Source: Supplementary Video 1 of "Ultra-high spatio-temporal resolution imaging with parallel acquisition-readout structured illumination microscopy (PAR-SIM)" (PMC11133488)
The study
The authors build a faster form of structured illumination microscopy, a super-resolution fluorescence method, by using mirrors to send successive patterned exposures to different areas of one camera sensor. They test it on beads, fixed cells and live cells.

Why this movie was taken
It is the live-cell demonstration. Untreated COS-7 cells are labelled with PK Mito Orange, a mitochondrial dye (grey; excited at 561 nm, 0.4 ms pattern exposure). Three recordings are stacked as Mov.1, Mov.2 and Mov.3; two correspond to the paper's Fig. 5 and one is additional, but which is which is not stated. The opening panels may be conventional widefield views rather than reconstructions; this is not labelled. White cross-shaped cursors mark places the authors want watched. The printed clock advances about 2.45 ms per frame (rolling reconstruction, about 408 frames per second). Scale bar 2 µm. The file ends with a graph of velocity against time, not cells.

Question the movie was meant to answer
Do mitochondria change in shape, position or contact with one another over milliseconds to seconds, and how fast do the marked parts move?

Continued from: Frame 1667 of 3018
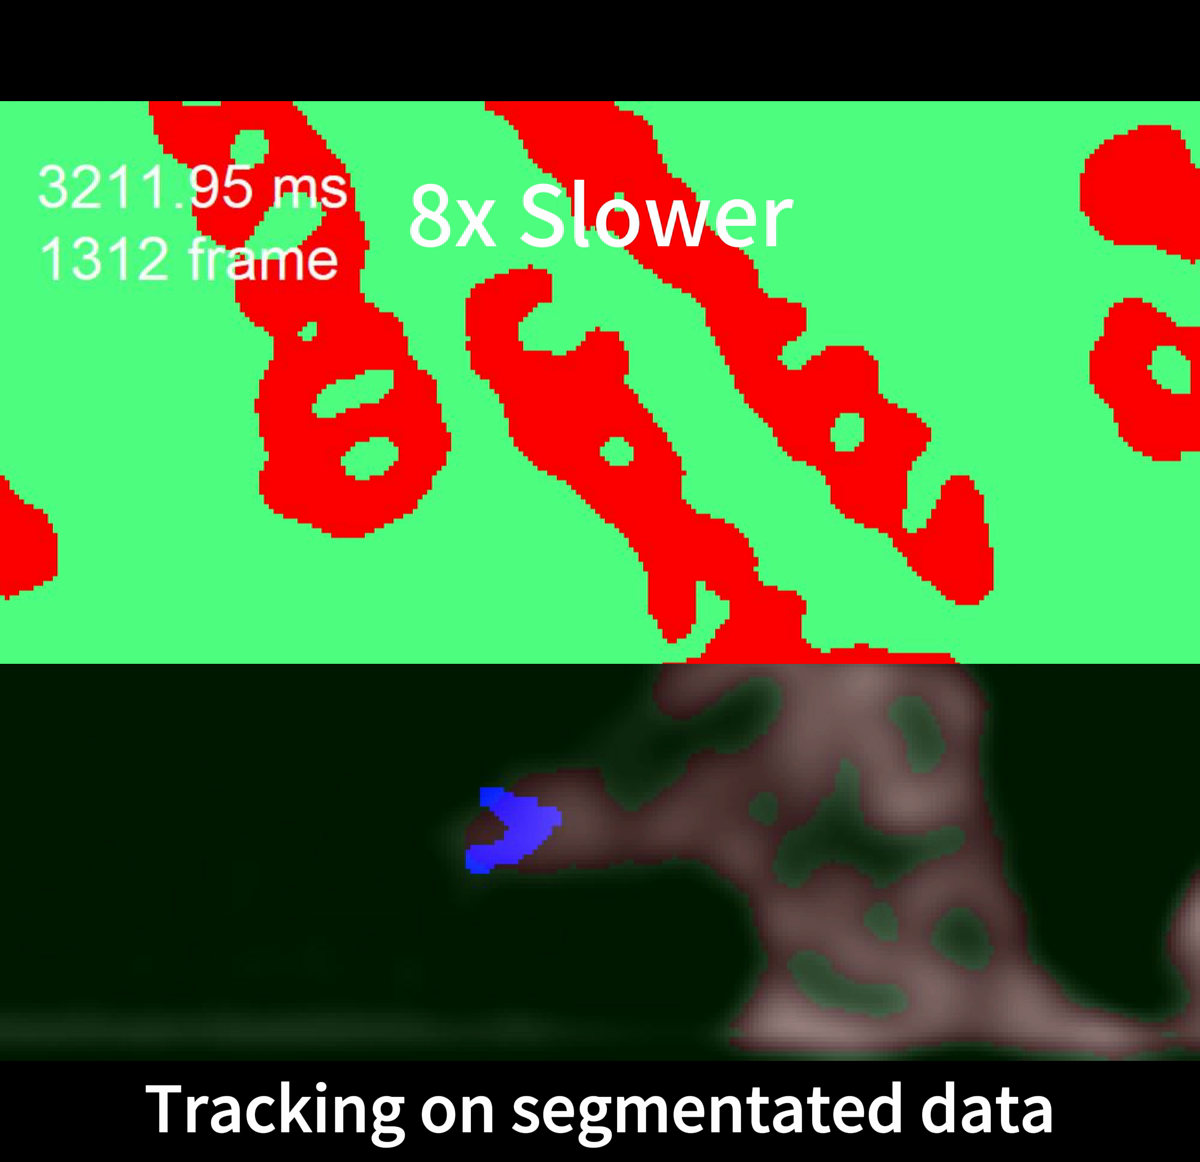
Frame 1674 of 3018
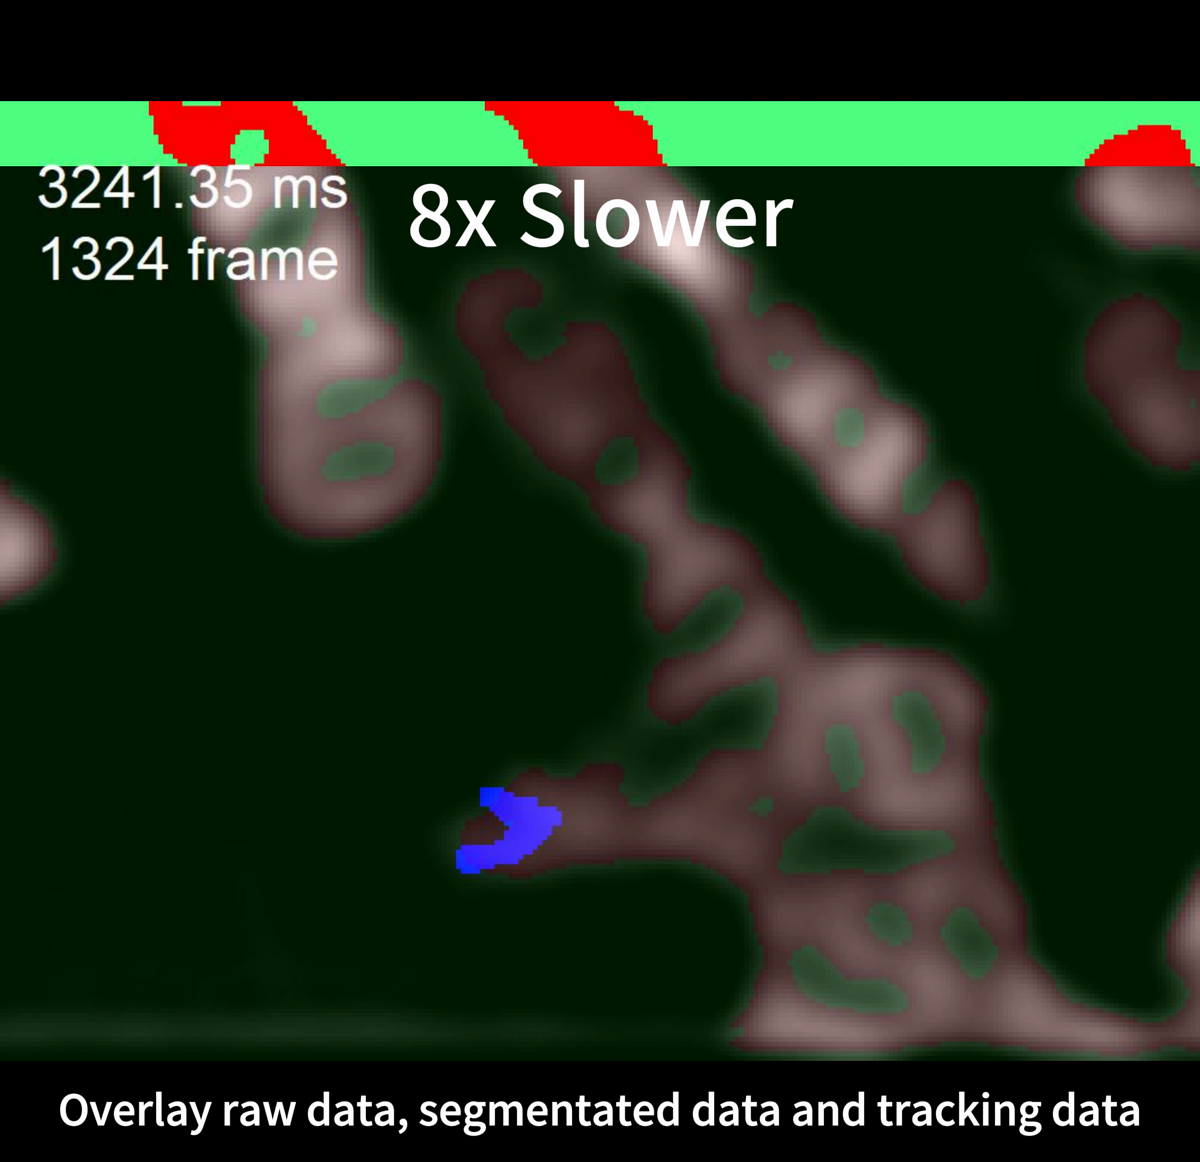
The mitochondrion is still extending its tip at most slowly: the lower limb of the tracking trail lengthens by one small step over 29 ms, no more than the flicker of the threshold edge. That direction matches the renewed outgrowth but adds no independent evidence of pulling.

With the dye visible across most of the neighbourhood, inner membrane is uneven along each organelle. The nearby rod has two bright zones around a dim spot, then a notch and a much dimmer end segment. Faint signal crosses the notch and a bridge remains, so this is not completed division; it could be a constriction or a cristae-poor stretch. The swollen end's gaps also hold dye, so they are probably matrix between cristae clusters. Meanwhile the far-side mitochondrion loses its enclosed gap and the diagonal one closes its fork, changes too quick and too threshold-dependent to call remodelling or fusion.

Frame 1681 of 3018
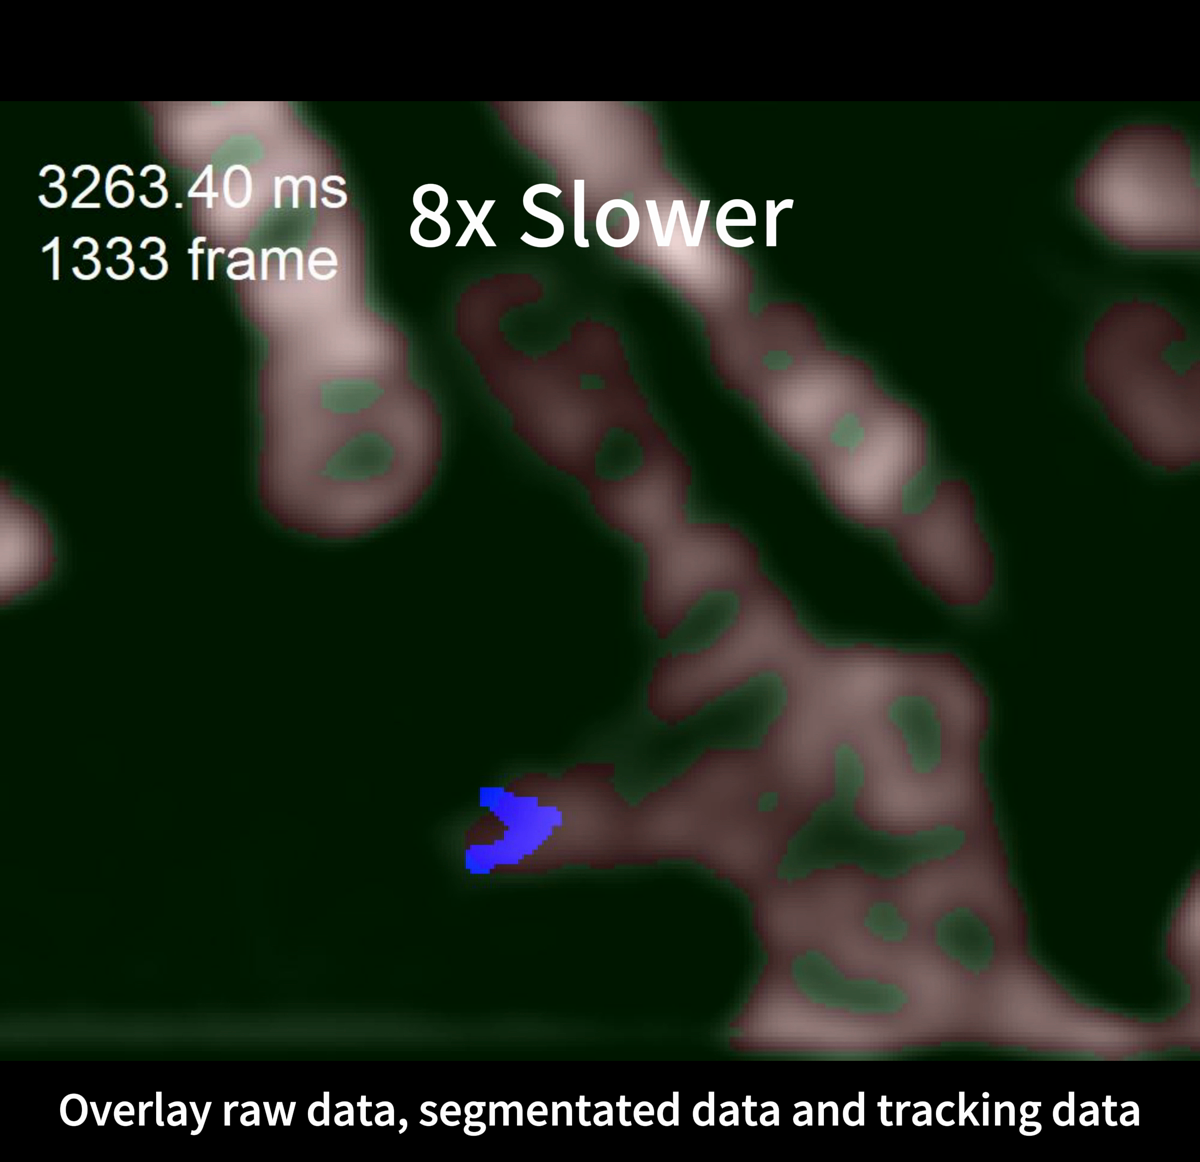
The mitochondrion has not visibly extended its tip further. Over 22 ms the tracked end and the mask edge slip back by about the one step they had just gained, so that gain was flicker and not the start of a pull. At roughly 0.3 µm/s the membrane would move only about 7 nm in this time, so slow pulling by a motor or the ER could still be under way. The loss of that step from the tracking mark also means it is not a strictly cumulative trail.

The nearby rod keeps its two bright inner-membrane zones, the dim spot between them and the notch before its end segment, still bridged by dye. These features are therefore steadier than the mask noise: probably clustered cristae beside a constricted or cristae-poor stretch, with no sign of scission. In the broad body two weak-dye gaps join, and a new one opens in the diagonal mitochondrion, but the dye beneath barely changes, so neither counts as cristae remodelling.

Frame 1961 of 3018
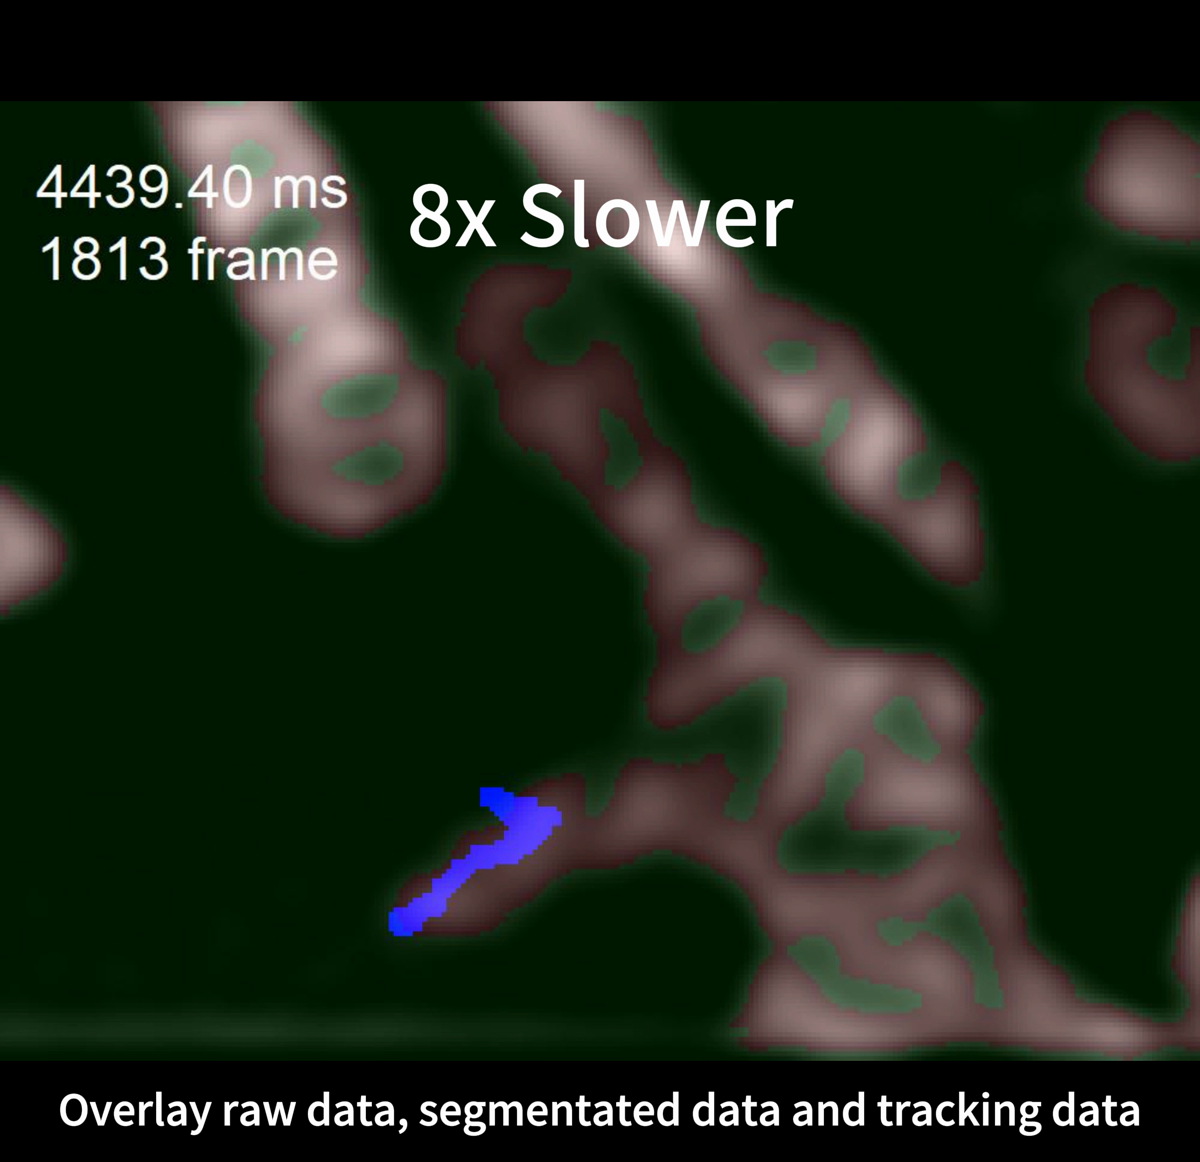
The mitochondrion is now clearly drawing its tip farther into open cytoplasm. From 3.26 to 4.44 s the tip gains nearly the neighbouring rod's width on one consistent heading, well beyond mask flicker, which confirms the renewed outgrowth. Progress is uneven: quickest before about 3.46 s, then slow with smaller advances. That would suit a motor working against membrane tension and drag, though steady pulling by moving ER is also possible and tip tracking adds jitter.

The arm bends toward the new heading instead of staying straight, and keeps a substantial width as it lengthens. The force therefore probably acts near the tip, with membrane supplied or redistributed from the broad body, although the dim inner membrane makes width uncertain.

The arm seems to bridge to the body's upper finger near 3.84 to 4.04 s, then separates; blur or brief contact fits better than fusion. The rod's end segment remains joined, so its notch still shows no scission. With neighbours nearly stationary, this is local pulling and not bulk flow.

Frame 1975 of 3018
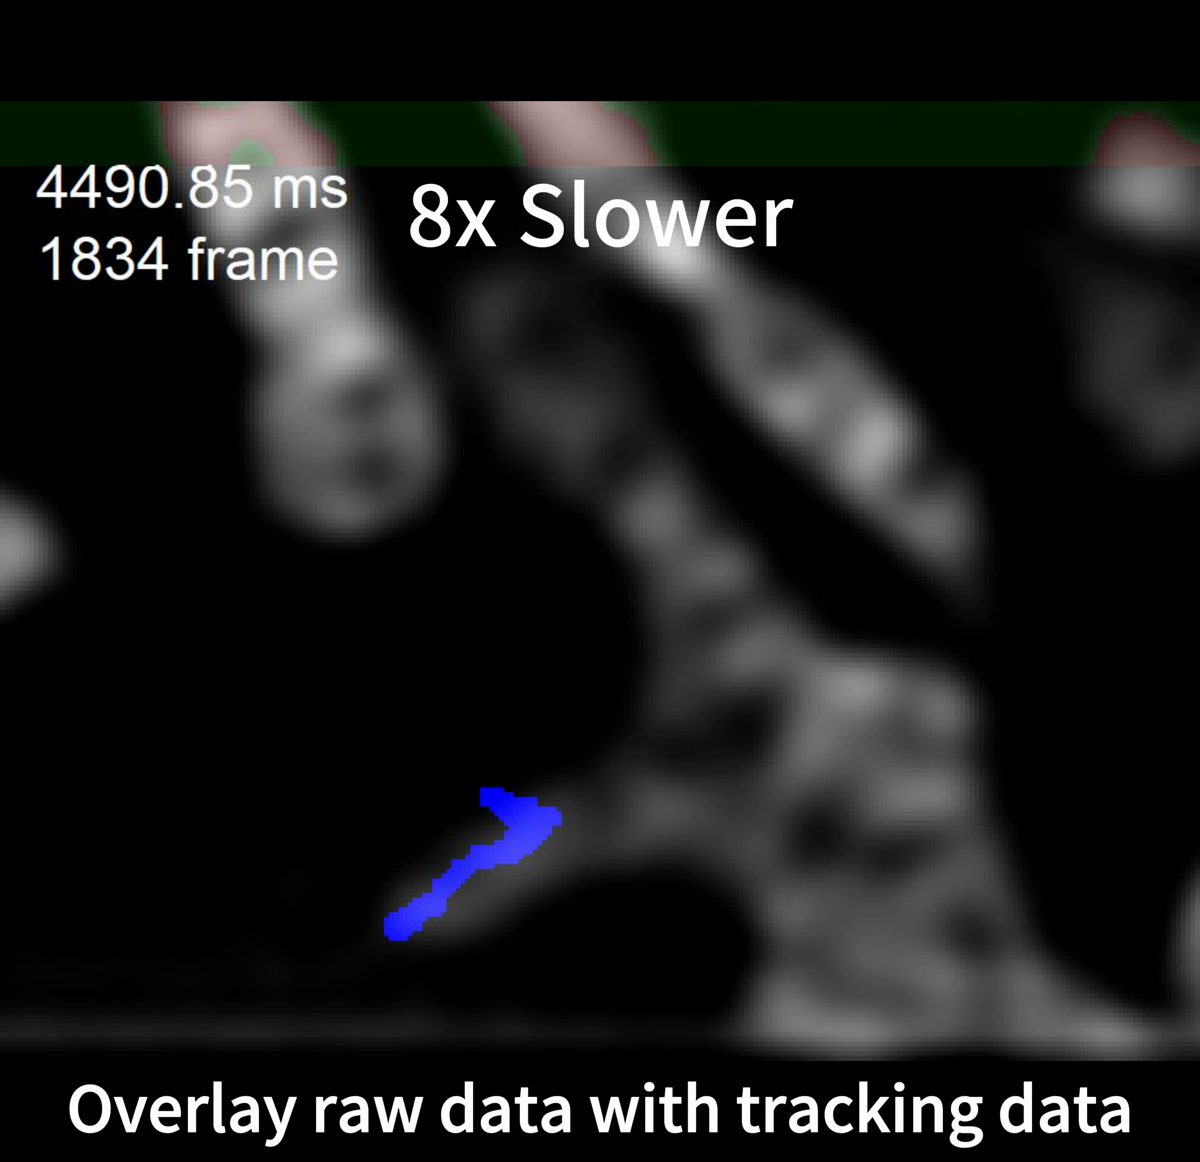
The mitochondrion holds its extended tip without a measurable further advance: over 51 ms the tracked end steps outward and then partly slips back. Slow pulling could continue unseen, since 0.3 µm/s would give only about 15 nm.

With the mask withdrawn, the dye shows the arm as a dim but continuous inner-membrane extension of the broad body. It runs alongside the recent limb of the trail, so the tip has mainly lengthened along the arm's own axis, as a motor or ER contact pulling near the end would produce, although some sideways swing remains possible.

The diagonal mitochondrion did not divide, even though the mask briefly detached its far end, because faint dye still spans the gap. Faint haze also lies between the arm and the body's upper finger, so their separation in my last note may have been a threshold effect; contact remains unresolved. The swollen end keeps its two dark spots in the dye itself, supporting probable matrix between cristae clusters.

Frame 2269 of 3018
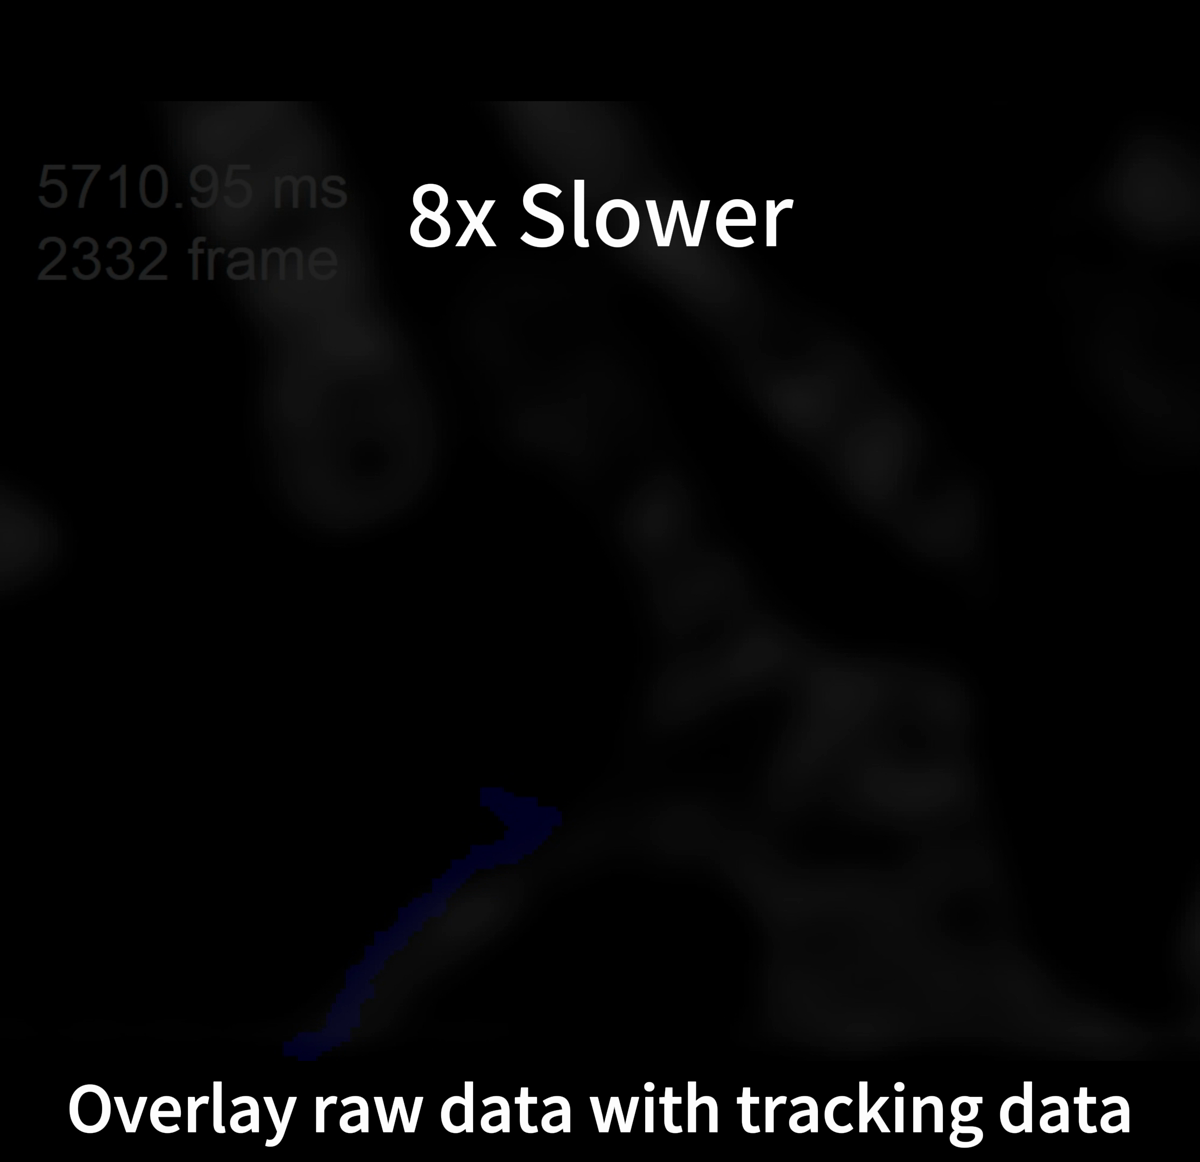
The mitochondrion keeps drawing its tubule into open cytoplasm, and the pull is again uneven. The tip advances slowly from 4.49 to 4.89 s, goes about twice as fast until roughly 5.25 s, then slows. A motor overcoming drag in bursts, or a moving ER contact, would fit; in other COS-7 cells KIF5B draws out similar thin mitochondrial tubules (PMC7478960). The path steepens during the quick phase; its final sideways foot lies at the crop edge, so both the slowing and the foot may be tracking of a cut-off tip and not a turn.

The inner membrane follows into the extension, with a brighter patch midway along the arm by 5.3 s and no clear break at its base, consistent with membrane being drawn from the broad body. The arm lies on the inside of the trail's curve, perhaps because tension straightens it, though the tracker may follow its edge.

In the swollen end, the bar between two dark spots has been weak since about 4.9 s, and by 5.51 s the spots look like one elongated gap. The bar also faded briefly and came back several times earlier, so this is no more than possible cristae rearrangement; focus or noise could do the same. The closing fade is an edit.

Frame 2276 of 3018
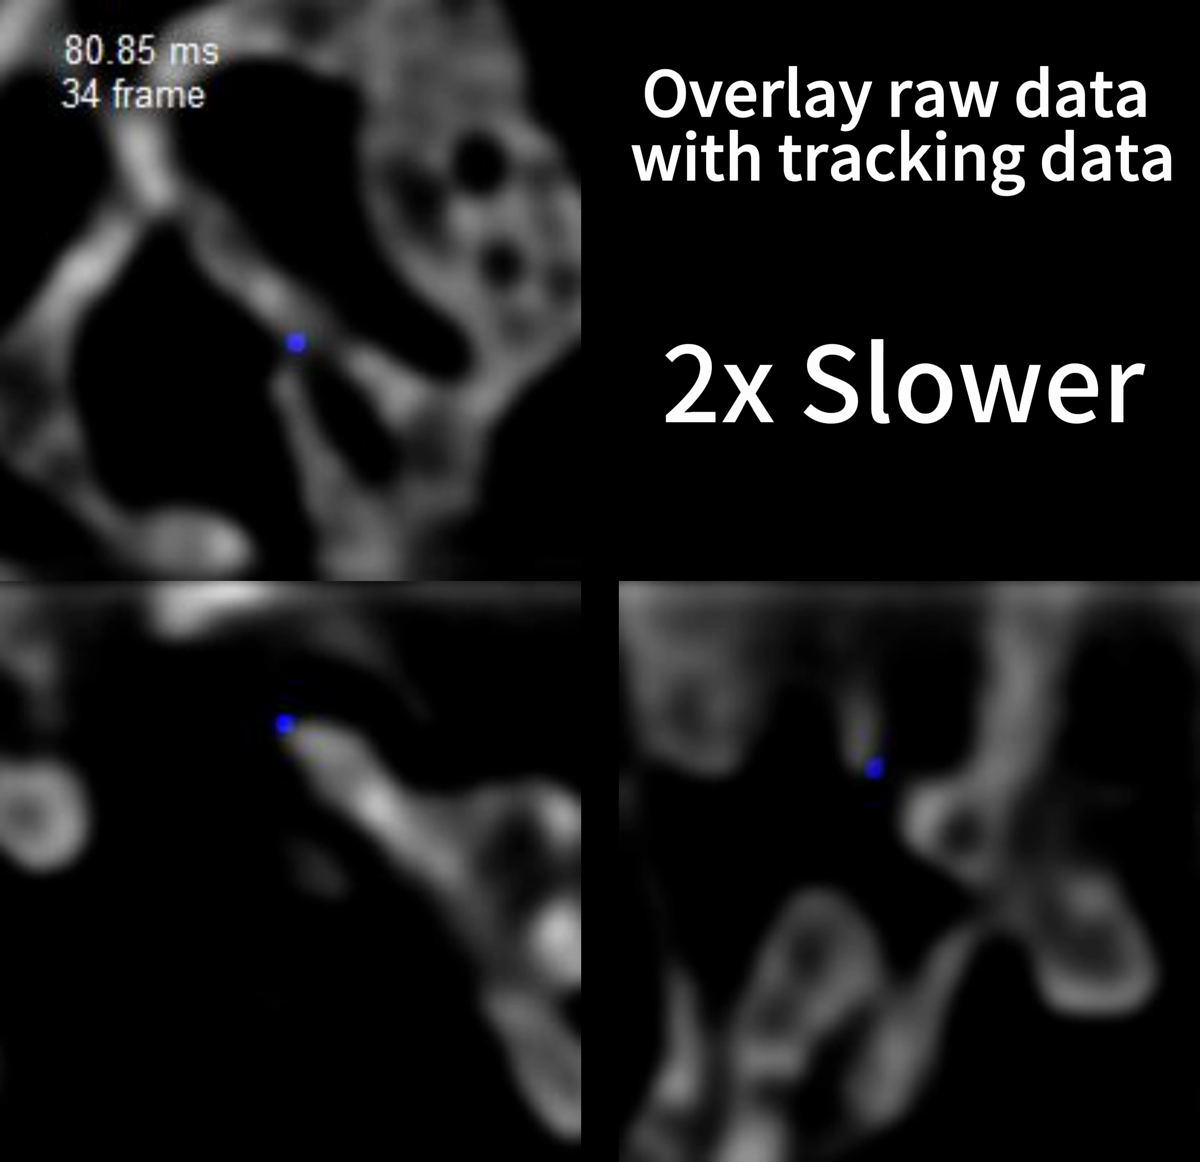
Attention now moves from the Mov.1 outgrowth to three other tracked mitochondrial parts, all in Mov.2. The clock has restarted at about 81 ms, so the new arrangement is not motion, and one moment cannot show it.

In the first, just beside the central crossing, a diagonal tubule running from it, a short arm from a broad mitochondrion and a tapered finger converge at the mark. Faint inner-membrane signal links the tubule and arm, and the finger's tip lies against the tubule under the mark, where the earlier reconstruction showed weak dye between them. This could be a weak branch point or ends in close apposition. The broad body holds round dark voids, probably matrix cleared of cristae; in other work such voids generally hold mtDNA nucleoids (PMC6712041).

The other two marks follow free ends: the tip of a bright, tapering mitochondrion, and a dim, slender finger that points down toward a bright stub across a narrow gap. Motors or ER contacts could engage such tips, but pulling is not yet shown.

